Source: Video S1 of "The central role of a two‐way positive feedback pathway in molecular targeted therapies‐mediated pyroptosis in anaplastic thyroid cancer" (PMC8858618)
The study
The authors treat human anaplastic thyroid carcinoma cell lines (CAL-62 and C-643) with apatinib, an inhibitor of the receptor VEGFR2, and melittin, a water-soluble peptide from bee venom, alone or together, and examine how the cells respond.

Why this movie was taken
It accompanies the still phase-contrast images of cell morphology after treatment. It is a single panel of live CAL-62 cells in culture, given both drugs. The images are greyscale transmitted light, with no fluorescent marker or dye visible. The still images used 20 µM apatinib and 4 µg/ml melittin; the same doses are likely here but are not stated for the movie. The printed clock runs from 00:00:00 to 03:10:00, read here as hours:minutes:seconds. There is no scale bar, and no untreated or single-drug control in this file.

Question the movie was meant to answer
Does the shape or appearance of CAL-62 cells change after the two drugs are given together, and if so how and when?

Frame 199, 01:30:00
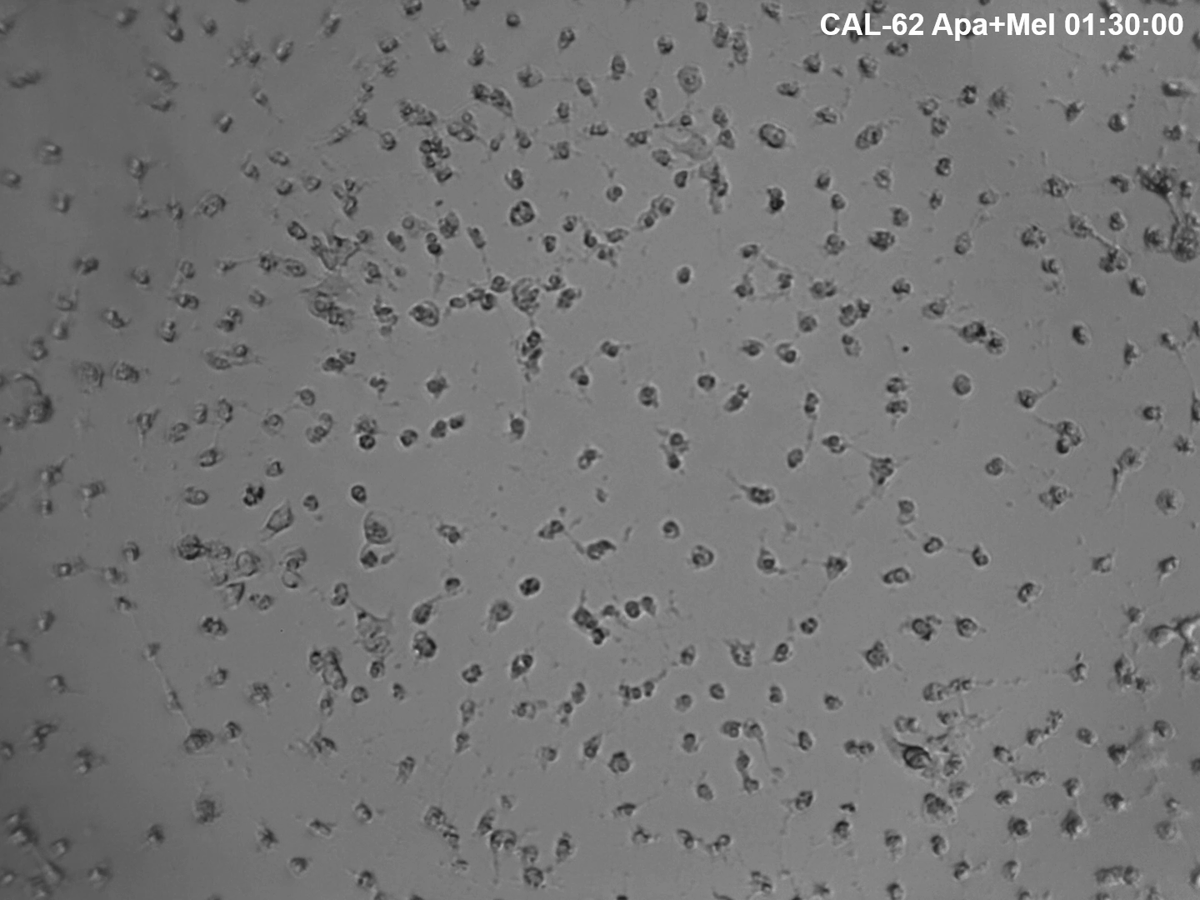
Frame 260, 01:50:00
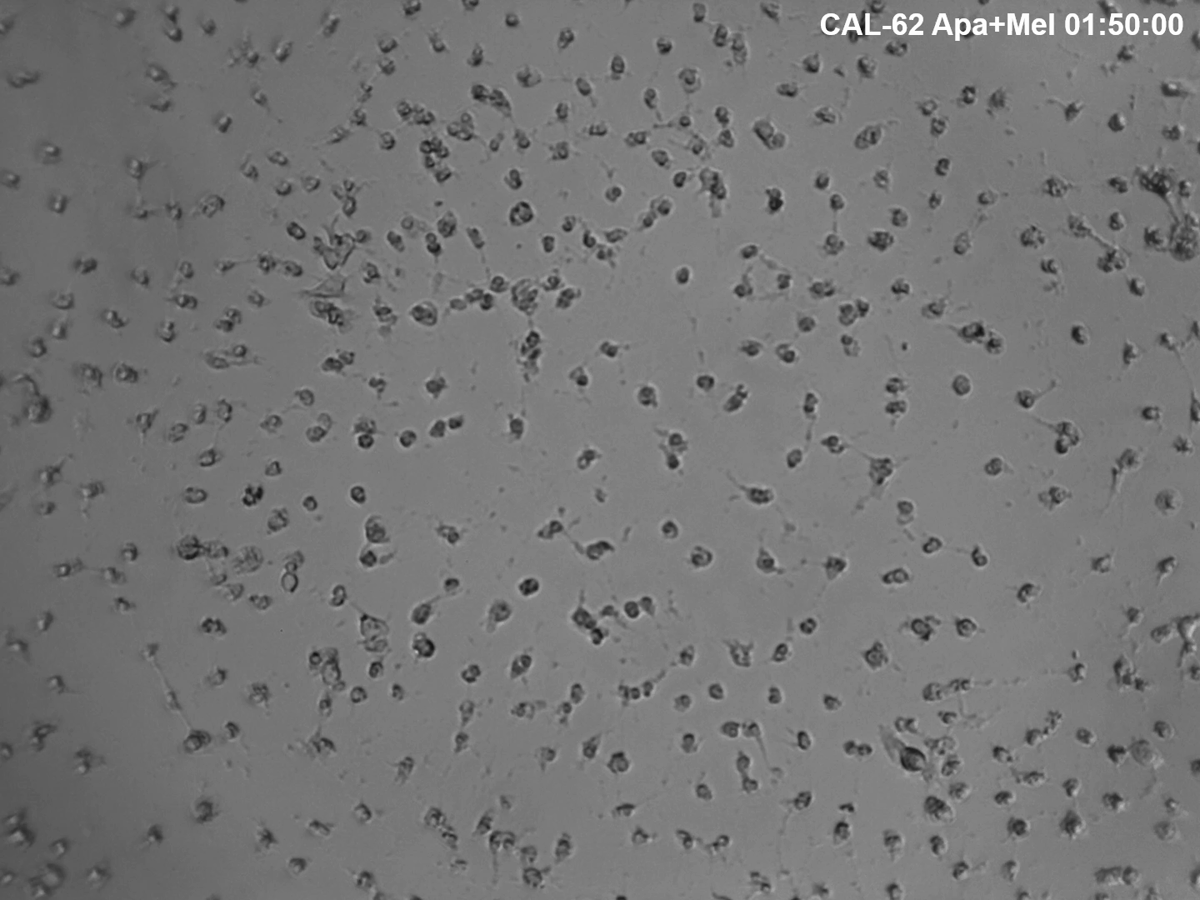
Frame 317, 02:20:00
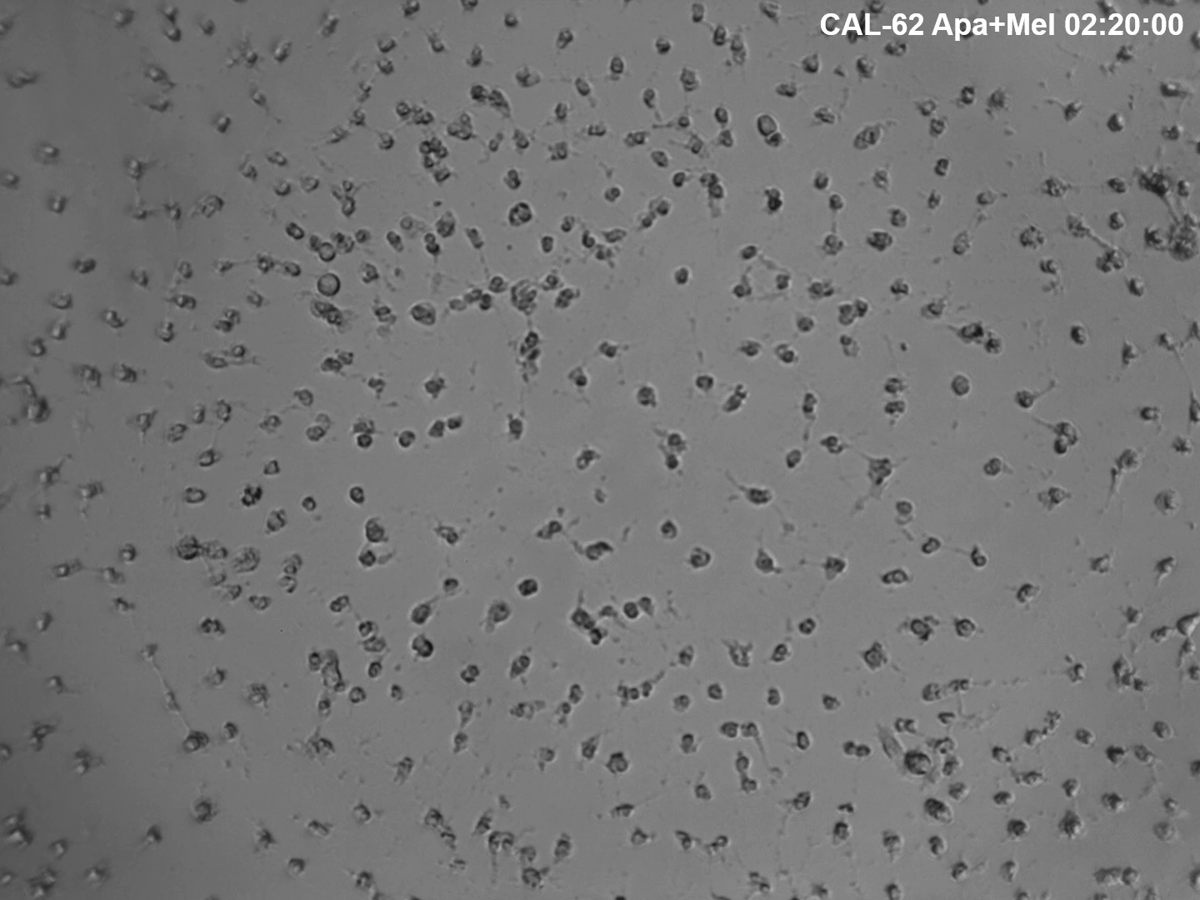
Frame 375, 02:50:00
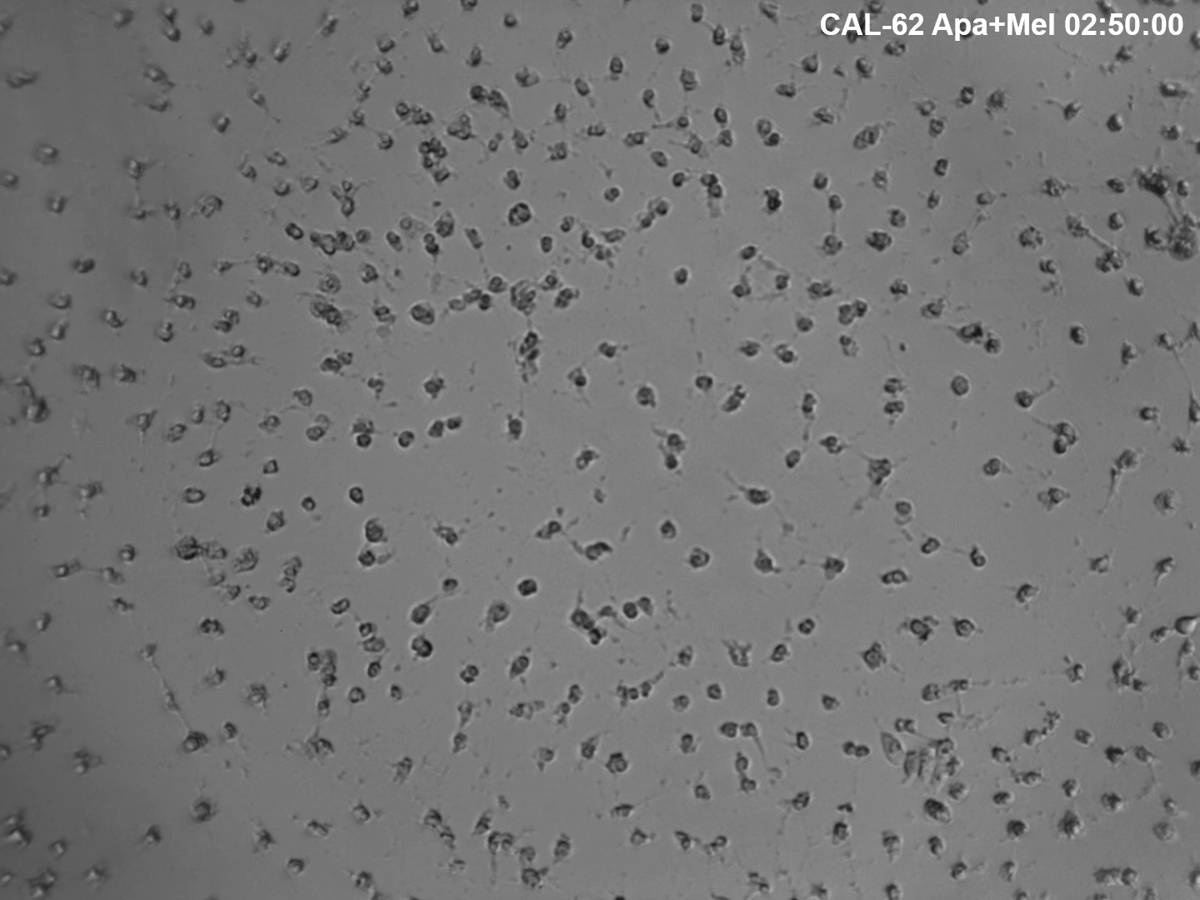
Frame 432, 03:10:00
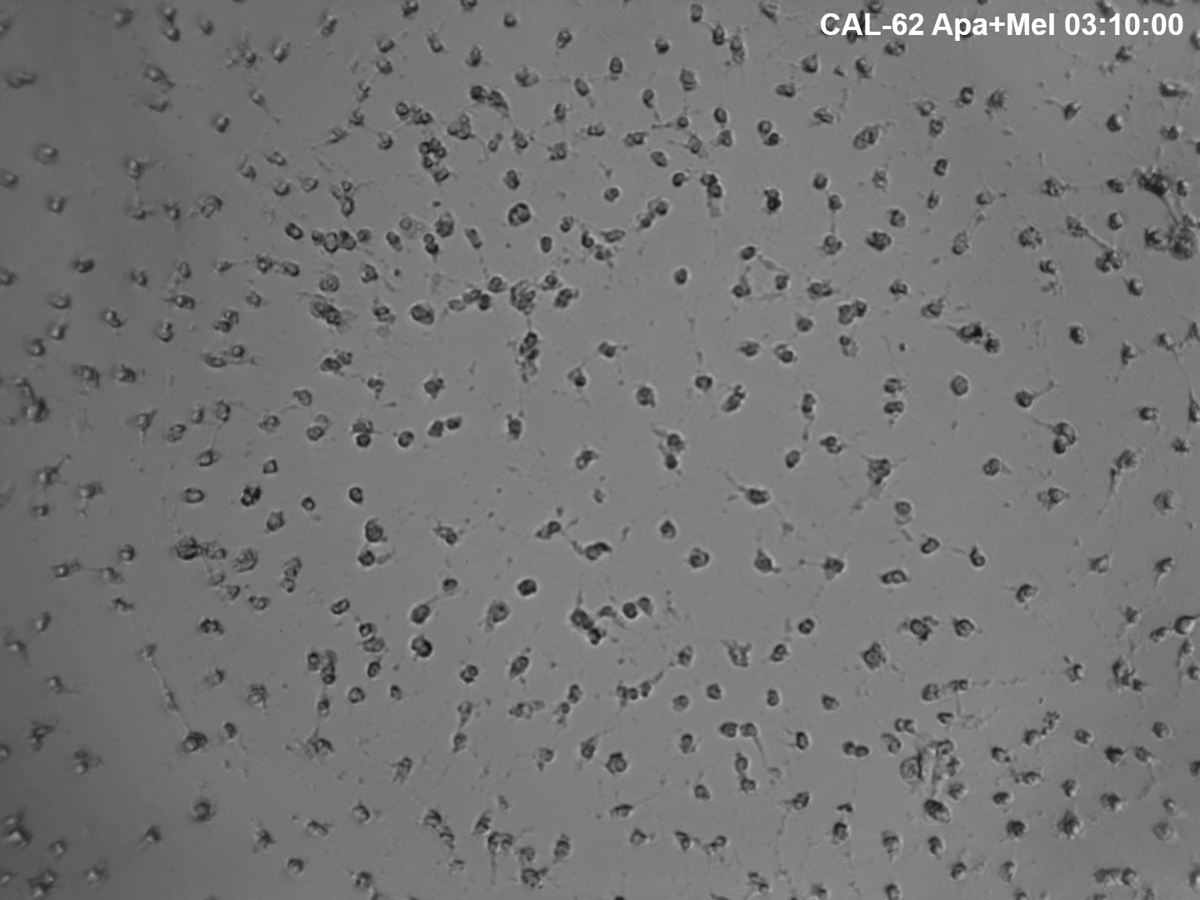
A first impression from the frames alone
A late dense cell may round up and divide among the lysed population. Seen: a dense, pointed oval at 01:30 becomes a tight, refractile sphere by about 02:10. By 02:30-02:50 it has gone, and narrow, clear-edged bodies lie in its place. At 03:10 a pale, clear-edged disc appears where one of them was. The notes read this as collapse, detachment or uncovering of neighbours. Inference: the order (gradual rounding, a compact sphere, then two or more elongated bodies, at least one still able to balloon) is also what mitotic rounding, division and daughter re-spreading would give. If so, a cell kept ATP, cortex and volume control for over two hours in the drugs. That would also weaken the statement that no cell re-spreads. Overlapping cells and 10-minute sampling make this uncertain.

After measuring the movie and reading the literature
A late round cell flattens; division not shown
In one place in one drug movie, a compact cell that traces back to a round cell at the start faded and was replaced by flat bodies after more than two hours; no division is visible, and the images cannot tell whether it spread, leaked or uncovered its neighbours.

The decisive tests, a membrane dye, a DNA marker and faster sampling, do not exist for this movie. The event is real, but it is one event in one cluster, and its cause is untested.

The file contains 20 distinct images, ten minutes apart, and the stage is almost still after two hours. A dense pointed body in the lower-right cluster becomes nearly circular by 02:10-02:20, then fades where it sits. Its dark contrast falls from 203 to 55 between 02:10 and 02:50 while an adjacent corpse holds steady. Narrow bodies replace it, and one becomes a pale disc at 03:10.

The history changes the reading. By eye the body follows back to one of two smooth dark spheres at 00:00. They touch at about 00:20 and become lobed, and one is compact again by 01:20. The late rounding is therefore the end of a long compact state, lobed and then pointed in between, rather than a fresh entry into mitosis. Overlap at 00:20-01:10 makes that identity an inference.

None of the nine images from 01:20 to 02:40 shows a plate, furrow or paired half-spheres. Flat material appears by the sphere at 02:10, though that window touches its halo. A grey patch lies beside it from 01:20, near where the right-hand narrow body later appears. Against that link, the patch's fixed window loses its grey tone from 02:40, so continuity is by eye. The two left-hand bodies are not resolved beneath the sphere. Division between frames thus remains possible, at about 15%.

Spreading, leakage or uncovering of neighbours together is likelier, at about 60%. Renewed dark contrast at 03:00 argues against leakage of everything there. The later contraction and ballooning resembles two other late cells. Intact membranes until then are inferred from shape.

Counts do not support a rule. The target was the only hit in 183 dense-body observations in the CAL-62 movie. In the C-643 movie 181 observations gave two objects; one stayed static after fading and one was not inspected. Two of two isolated spheres inspected near the target ballooned within 50 minutes.

The paper's Figure 4D and text describe large bubbles, and I found no single-cell fate. Its EdU data leave about 8% positive cells at 24 h, so some late survivors are expected. Survival after gasdermin pores is already reported. What is left as new is a single unexplained late event.

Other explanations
1. Mitosis with two daughters, about 15%. For: sphere, then two side-by-side bodies within 20 min at one spot; the weak link of the third body to the patch leaves two or three new bodies. Against: compact since 00:00 by track, with a lobed phase and re-compaction; no plate or furrow in 9 images. Mitotic delay, slippage or a missed furrow is not excluded.
2. Cell-in-cell structure that opened, about 10%. For: two spheres meet at about 00:20; the later sphere has inner round bodies and a crescent rim. Against: the neighbour seems to remain outside as the teardrop and then the patch.
3. Detachment by drift, about 7%. For: loss of contrast within 30 min. Against: gradual fading at one position; no floating body seen in the crop.
4. Focus or video artefact, about 3%. Against: an adjacent corpse holds 51-53 in contrast from 02:10 to 02:50.
5. Something else in an unresolved overlap, about 5%.

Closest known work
Nearest for late survival: PMC12501301 (passages read): cells survive gasdermin pores if the stimulus is removed within about 1 h, and cells surviving a one-hour toxin exposure proliferate; differs in washout, cells and stimulus. Left as new here: at most one anecdotal late event with the drugs listed on the movie, without proof of survival or division.
PMC8858618 (source, passages read): same movie; population proliferation cut but not abolished; no single-cell fate found.
PMC6294780 (passages read): macrophages in pyroptosis stay attached until they lyse; different cells.
PMC4773363 (passages read): an anaplastic thyroid SW1736 cell divides into four, imaged every 10 min with H2B-GFP; shows the marker needed; drug-free.
PMC5624876 (passages read): cell-in-cell in attached tumour cells; inner cell left in 4 of 13; comparable only by shape.
PMC5505699 (passages read): mitotic cells can enter neighbours; no toxin.
PMC9592600, PMC8748731: search abstracts only, on repair or closure of gasdermin pores.

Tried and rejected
Late gradual rounding as fresh entry into mitosis: not supported, because the compact body traces to a sphere at 00:00, subject to the overlap at 00:20-01:10. Drift and repeated frames as the cause: rejected. A screen for dense bodies losing over 60% of dark contrast in 20 min recovered the target and no second case in Video S1, but it ignores small or very elongated bodies and was not validated on a known division. Fixed-window tracing of the grey patch into the right-hand body: failed after 02:30. Lobed isolated spheres P1 and P2 as positive examples of division: could equally be blebbing. Searches returned no report of division during this treatment, on titles and abstracts only.

